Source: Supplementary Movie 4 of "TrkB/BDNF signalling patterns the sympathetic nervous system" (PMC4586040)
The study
The authors film living transverse trunk slices (about 150 µm thick) of chick embryos by confocal time-lapse. They study how the early (primary) sympathetic ganglia, which form near the dorsal aorta, are moved dorsally to their permanent site, and what part preganglionic axons from the spinal cord play.

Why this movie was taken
It is part of the basic description of unmanipulated ganglia, at about stage HH 27-28. Premigratory neural crest was electroporated with an EGFP plasmid, so bright cells are labelled neural crest-derived cells. The file opens with a labelled drawing (PGN, preganglionic neurons; VR, ventral root; SN, splanchnic nerve; DRG, dorsal root ganglion; PSG, primary sympathetic ganglia). The later film frames have no structure labels. Left: greyscale; right: the same view colour inverted. Methods give one image every 5 min; no clock or scale bar is visible in the frames supplied. How the broad bright band at upper right was labelled is not stated.

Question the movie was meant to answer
How do cells of the primary sympathetic ganglion behave over time in relation to the ventral root?

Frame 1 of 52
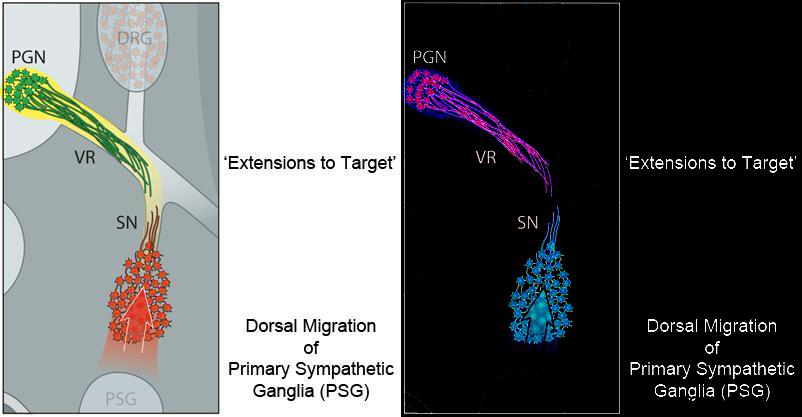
The sympathetic ganglion filmed here is built by trunk neural crest cells, which leave the dorsal neural tube, travel ventrally and gather beside the dorsal aorta as the primary sympathetic ganglion. In other work, BMPs from the aortic wall push these cells toward a noradrenergic neuronal fate. The ganglion is only lodging there: it later shifts dorsally to its permanent site near the ventral root, where preganglionic neurons of the spinal cord send axons out to innervate it. The two partners must therefore meet, and the movie asks how ganglion cells behave relative to that root: whether they move singly or as a group, and whether they reach toward the incoming axons. EGFP marks only the crest-derived cells that took up plasmid, so unlabelled neighbours will go unseen.

No living cells appear yet; this frame is the authors' drawing, a model rather than evidence. It shows preganglionic axons descending the ventral root while ganglion cells, already dorsal to their original site, send processes up the splanchnic nerve, with a gap still between the two. The large arrow proposes dorsal movement of the ganglion. Whether extensions precede cell bodies, and whether axons guide them, remains to be tested; images of unmanipulated tissue can show timing and contact, but not cause.

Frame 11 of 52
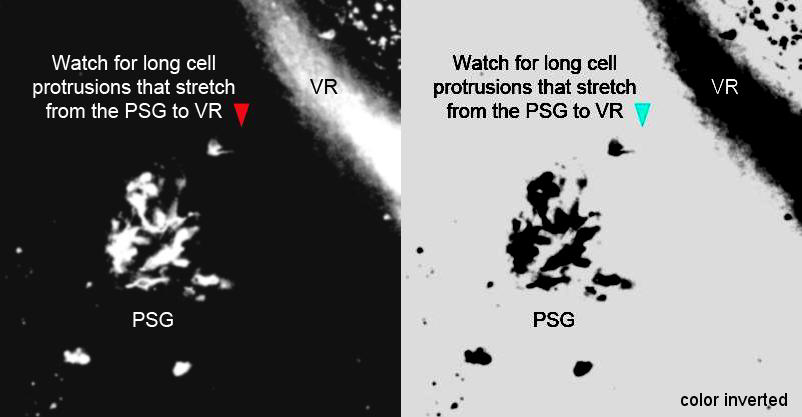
The primary sympathetic ganglion is now seen in living tissue, as a loose cluster of EGFP-labelled, crest-derived cells ventral to the ventral root and separated from it by a largely unlabelled gap. Many of these cells are elongated or branched and seem to touch, so they could pull on or signal to one another, though crowding and patchy labelling make true contacts uncertain. One labelled cell lies apart, on the root side of the cluster, with a short, thin process pointing toward the root. It is probably exploring the tissue ahead of the group, but a single image cannot show whether it is advancing, retracting or stationary.

The authors' labels identify the broad band as the ventral root. Its signal could come from motor and preganglionic axons or from crest-derived glia along them. The caption predicts long protrusions reaching the root; none spans the gap yet. This view replaces the drawing, so it sets a starting state and shows no movement.

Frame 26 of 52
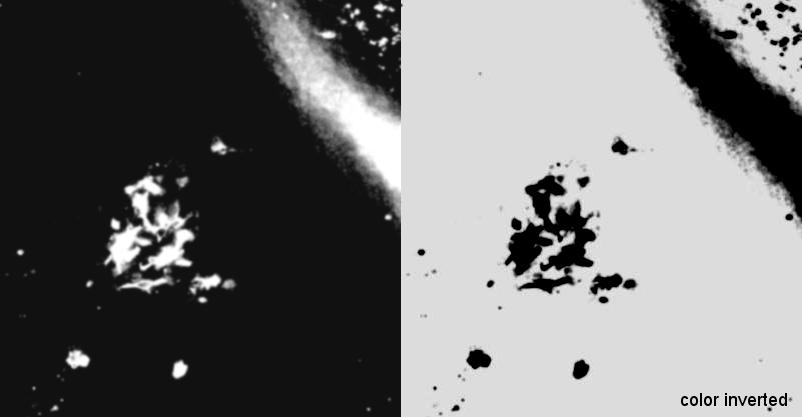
The ganglion is at the start of its recording here, and little biological time separates this view from the labelled one. That view was a held still whose cells match this image closely, so the two probably lie about one image (5 min) apart, and the still appears to be the later of the two. The differences therefore show how fast the cells change shape, not growth over an hour. On the dorsal side, the cells differ between a spread, branched outline here and a more rounded clump in the still. On the flank away from the root, a small rounded profile here stands slightly apart from its neighbours. Probably actin-driven protrusion and changing adhesion let the cells shuffle without dispersing, although cells shifting in depth could look similar.

The isolated cell on the root side carries a short process that continues toward the root as a faint, broken line of spots, covering about a fifth of the gap. In the still, only the near part remains. The outer spots may thus belong to a thin process near the detection limit that is withdrawing or fading, not one newly grown. It stops well short of the root, so no contact is shown, and one cell cannot establish attraction.

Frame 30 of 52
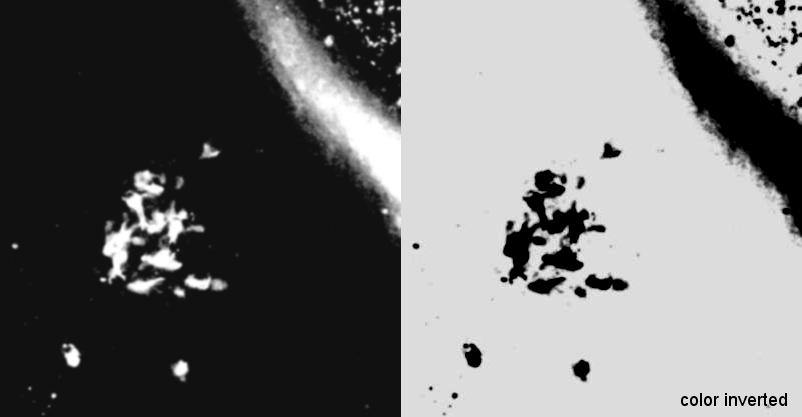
The root-side cell is remodelling its process rather than extending it steadily. The near part becomes a continuous, straight, thin projection, then shortens within a frame or two as the cell body turns crescent-shaped and finally triangular. Meanwhile, faint spots on the same line appear farther out, almost halfway to the ventral root. Perhaps they are swellings on a process too thin to detect between them, but shed fragments or another cell's debris remain possible. The body does not advance, so the process shows no sign yet of pulling it forward.

In the main ganglion, cells on the root-facing flank push out two short finger-like processes; one persists, while the other shrinks and breaks up. This probably reflects rapid actin turnover, with most protrusions failing to stabilise. The cluster stays in place. The rounded profile I noted on the far flank quickly rejoins its neighbours, so it was not a lasting separation. No labelled process visibly contacts the root.

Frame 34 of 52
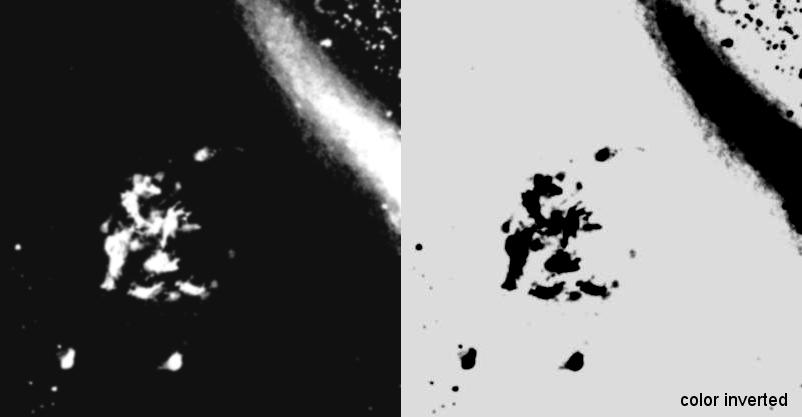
The ganglion's cells keep extending and withdrawing processes over minutes, with no net advance toward the ventral root. The root-side cell pulls its triangular outline into a compact oval, then regrows a hair-thin process rootward. This soon fades near the body, leaving a short, slightly curved segment about a third of the way to the root. Because a line now appears where I saw only spots, a real process too thin to detect along its whole length becomes likelier than shed debris. It reaches no farther than those spots did, and the body stays put.

The isolated cell ventral to the ganglion also remodels: from rounded to a spindle with opposite processes, then to a pear shape with one tail. Cells at the ganglion's ventral edge briefly become spiky, then smooth out, and those at its root-side corner draw inward, so the cluster starts to narrow. A rounded profile again stands apart on the far flank. Protrusion is therefore not special to the root-facing side; what may differ is how long and how repeatedly that cell probes in one direction. Rapid actin turnover with weak anchorage probably explains the brief lifetimes. No labelled process visibly contacts the root.

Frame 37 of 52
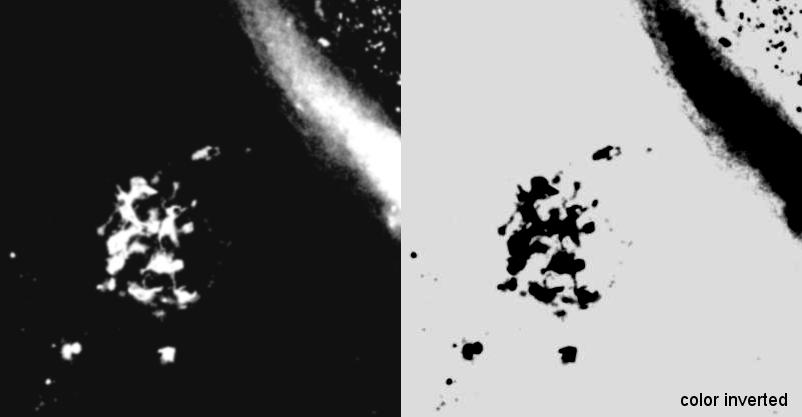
The ganglion is drawing itself into a narrower, more interconnected group while keeping its place. Cells at the root-side corner of its ventral edge pull inward by about a cell diameter, so the cluster's width shrinks by roughly a tenth in 15 min. This is probably retraction and adhesion gathering outlying cells, though cells leaving the focal plane could contribute. A central branched cell and its ventral neighbour are joined by a bridge that thins to a thread, and a second fine strand then links that neighbour toward the ventral edge. These may be adhesive contacts, in other work often cadherin-based, though overlap in depth could mimic them. Linkage is not uniform: the ventral tip of the long flank cell pinches off as a separate rounded profile. On the root-facing flank, a pointed process gives way to a rounded knob, and an edge cell's rootward spike grows, then withdraws.

The root-side cell stretches its body along its probing axis and ends in two short prongs. Farther out, the line segment is reduced to one spot, slightly nearer the root. This could be the start of forward movement, but its rear has not clearly followed. The nearer isolated ventral cell shifts dorsally by about half its diameter, toward the cluster; the other shifts likewise, so tissue drift may share in it. No labelled process visibly contacts the root.

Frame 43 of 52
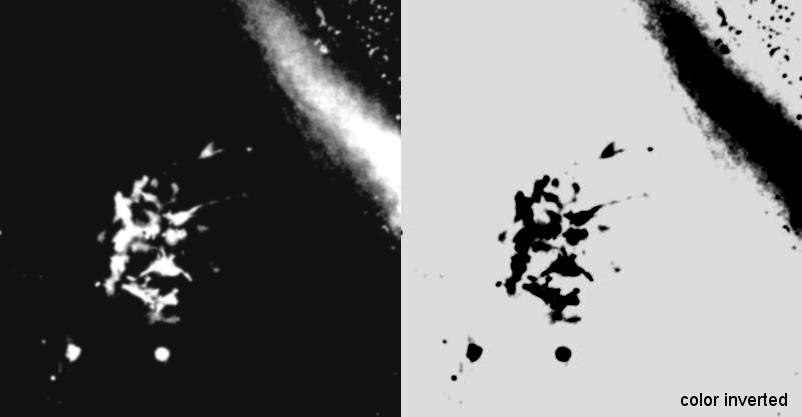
A cell within the main ganglion now sends a long process toward the ventral root, so far-reaching protrusion is not limited to the isolated root-side cell. On the root-facing flank, a short spike first reaches out and partly withdraws, then breaks into beads, refills as a thin strand and lengthens with every image. Its beaded end gains roughly a tenth of the gap per image and now lies about 40% of the way to the root. This sustained growth argues against a pre-existing process merely entering the focal plane. The cell tapers into the strand and parts from its neighbours, as if shape and adhesion were reorganising along one axis. Actin and microtubules probably support this.

The bridges I read as growing interconnection have largely thinned or broken, so those contacts were transient. The root-side cell also reaches out again: a thin line regrows from its body to the distal spot, then fades to leave the spot alone. The spot stays put and the body becomes pointed without advancing, which weakens my suggestion of forward movement but supports a real process that fills and empties. One isolated ventral cell, which had a short tail toward the ganglion, loses it and rounds up, perhaps by losing adhesion or preparing to divide. No labelled process visibly contacts the root.

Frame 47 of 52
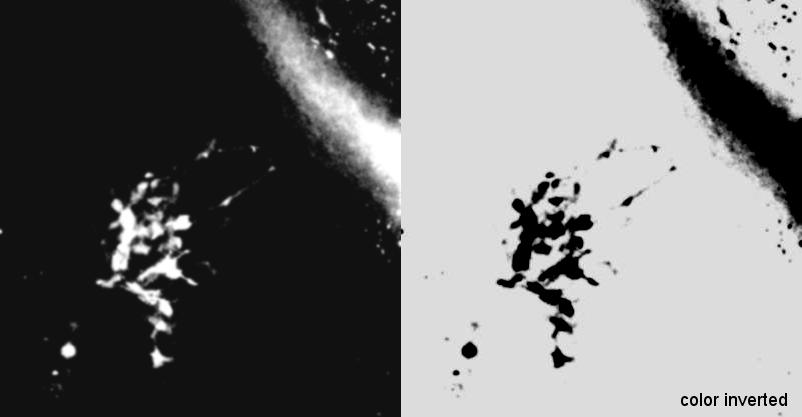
A swelling now moves outward along the ganglion cell's long process as its tip closes on the ventral root. The strand first becomes continuous to its tip; then a spindle-shaped swelling appears along it, trailing a faint thread to the cluster, and shifts outward by about a tenth of the gap in 10 min as the trailing link is lost. The thin leading end advances faster, from about 40% to about 70% of the gap. Either a slender cell is leaving, its contents pulled into its leading process, or a bolus of cytoplasm is moving along a process. A rounded body remains at the strand's origin, so departure is unproven; fragmentation is also possible.

The root-side cell's distal spot is again linked to it by a beaded line, supporting a real process, while its body thins, perhaps by redistribution or focus shift. Within the ganglion, the central cell and its ventral neighbour touch again, so contacts are remade as well as lost. Ventrally, the rounded cell spreads again without visible daughters, weakening my division idea, and edge cells stretch toward it in a chain. The main cluster stays put, and no labelled process visibly contacts the root.

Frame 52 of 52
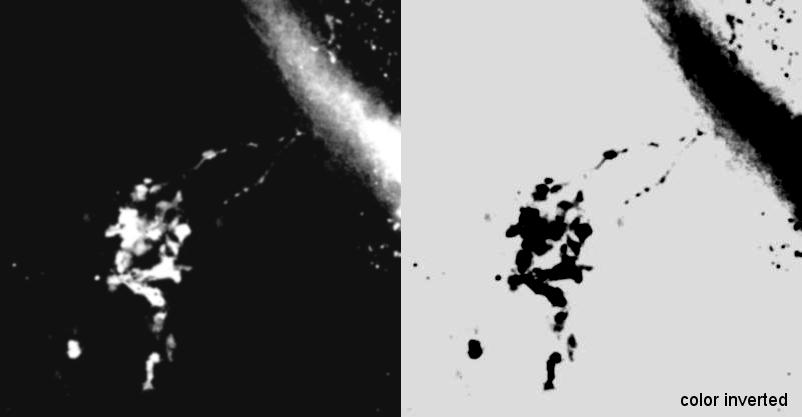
Ganglion cell processes now appear to reach the ventral root while the ganglion itself stays behind. The long strand advances first: its thin tip crosses the remaining gap within about three images, ends at the root's edge, and stays there for the last 10 min, where a bright spot builds up. Meanwhile its swelling moves on to about halfway, then stretches: its rear stays fixed while its front reaches about 60% of the gap, and it breaks into a row of beads. That favours cytoplasm spreading along a process over the departing cell I suggested, although the lost link to the cluster leaves fragmentation possible. A labelled process growing out from the root to meet the strand cannot be excluded either.

A second, broken line of beads runs from the root-side cell toward the same spot, perhaps along a shared path or toward a local cue, though a gap remains partway along it. The cell's body has not advanced, but is now spindle-like, with a tail that continues as faint traces to the ganglion's dorsal edge; this cell may never have been fully isolated. Probably the tips are gaining anchorage at the root, though true contact and attraction are unproven.

The main cluster shows no dorsal shift, and the ventral-most cell stretches away from it as the chain breaks. In this movie, reaching precedes any ganglion movement.

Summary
Primary sympathetic ganglion cells, derived from neural crest, must meet preganglionic axons leaving the spinal cord through the ventral root. Here the EGFP-labelled cells probe by repeatedly extending and withdrawing processes while the ganglion stays in place. Times count from frame 26, where the recording starts, assuming one 5-min image per frame; the labelled view before it is a held still that matches the second image.

At 0 min, a loose cluster lies ventral to the root, with one cell apart on the root side whose thin process covers about a fifth of the gap. From about 5 to 40 min that process shortens, fades and regrows. Cluster cells change shape and contacts without advancing, and by 55 min outlying root-side cells at the ventral edge have drawn in. The cluster thus becomes about a fifth narrower, reaching roughly 30% by the end. From about 70 min a cell on the root-facing flank grows a long process, 40% across the gap by 85 min and 70% by 105 min. A swelling moves outward along it from about 95 min. The tip reaches the root's edge at about 120 min, and by 130 min two beaded paths point to the same spot while the cell bodies remain behind. Probably most protrusions collapse through rapid actin turnover and a few become stabilised, perhaps by anchorage or a local cue.

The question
The movie answers this partly. Ganglion cells are restless but show no collective dorsal movement over about 2.2 h; two extend long, thin processes toward the ventral root. Frame 26 shows early probing, frame 34 its incomplete, discontinuous form, frame 43 a second long process, and frame 52 apparent arrival at the root's edge. Reaching therefore precedes any ganglion movement here.

The movie does not show that processes pull the ganglion dorsally or that preganglionic axons attract them. Contact is unproven: the root's edge is diffuse, the strands are broken, and depth is unresolved. A labelled process leaving the root could also supply the last stretch. Only two paths approach it, in one slice with mosaic labelling. In mouse, ablating motor nerves mispositions some sympathetic precursors (PMC11329663), so a role for the root is plausible but not tested here.

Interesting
1. Two beaded paths point to one spot at the root's edge (frame 52). This could mark a local attractant, a shared substrate or an axon tip. One path is tracked to the spot; the other has a gap, so convergence is likely rather than certain, and chance is possible. Label preganglionic axons and glia separately, image in three dimensions, then ablate the axons.

2. A swelling travels along the long process to about halfway while the tip reaches the root, then stretches into beads (about 95-130 min). It could deliver cytoplasm or membrane for growth, or signal fragmentation. I am fairly sure of the movement, unsure of its meaning. Image membrane, microtubules and mitochondria together, with a cell-death marker, faster than every 5 min.

3. A cell ventral to the ganglion drifts dorsally by about its own diameter, rounds up (frame 43), respreads without visible daughters and then stretches ventrally (frame 52). Adhesion may cycle, and not all cells head for the root. Its shape and position can be followed from image to image; drift may explain part of the shift. Track nuclei and adhesion reporters; compare slices with cadherin blocked.

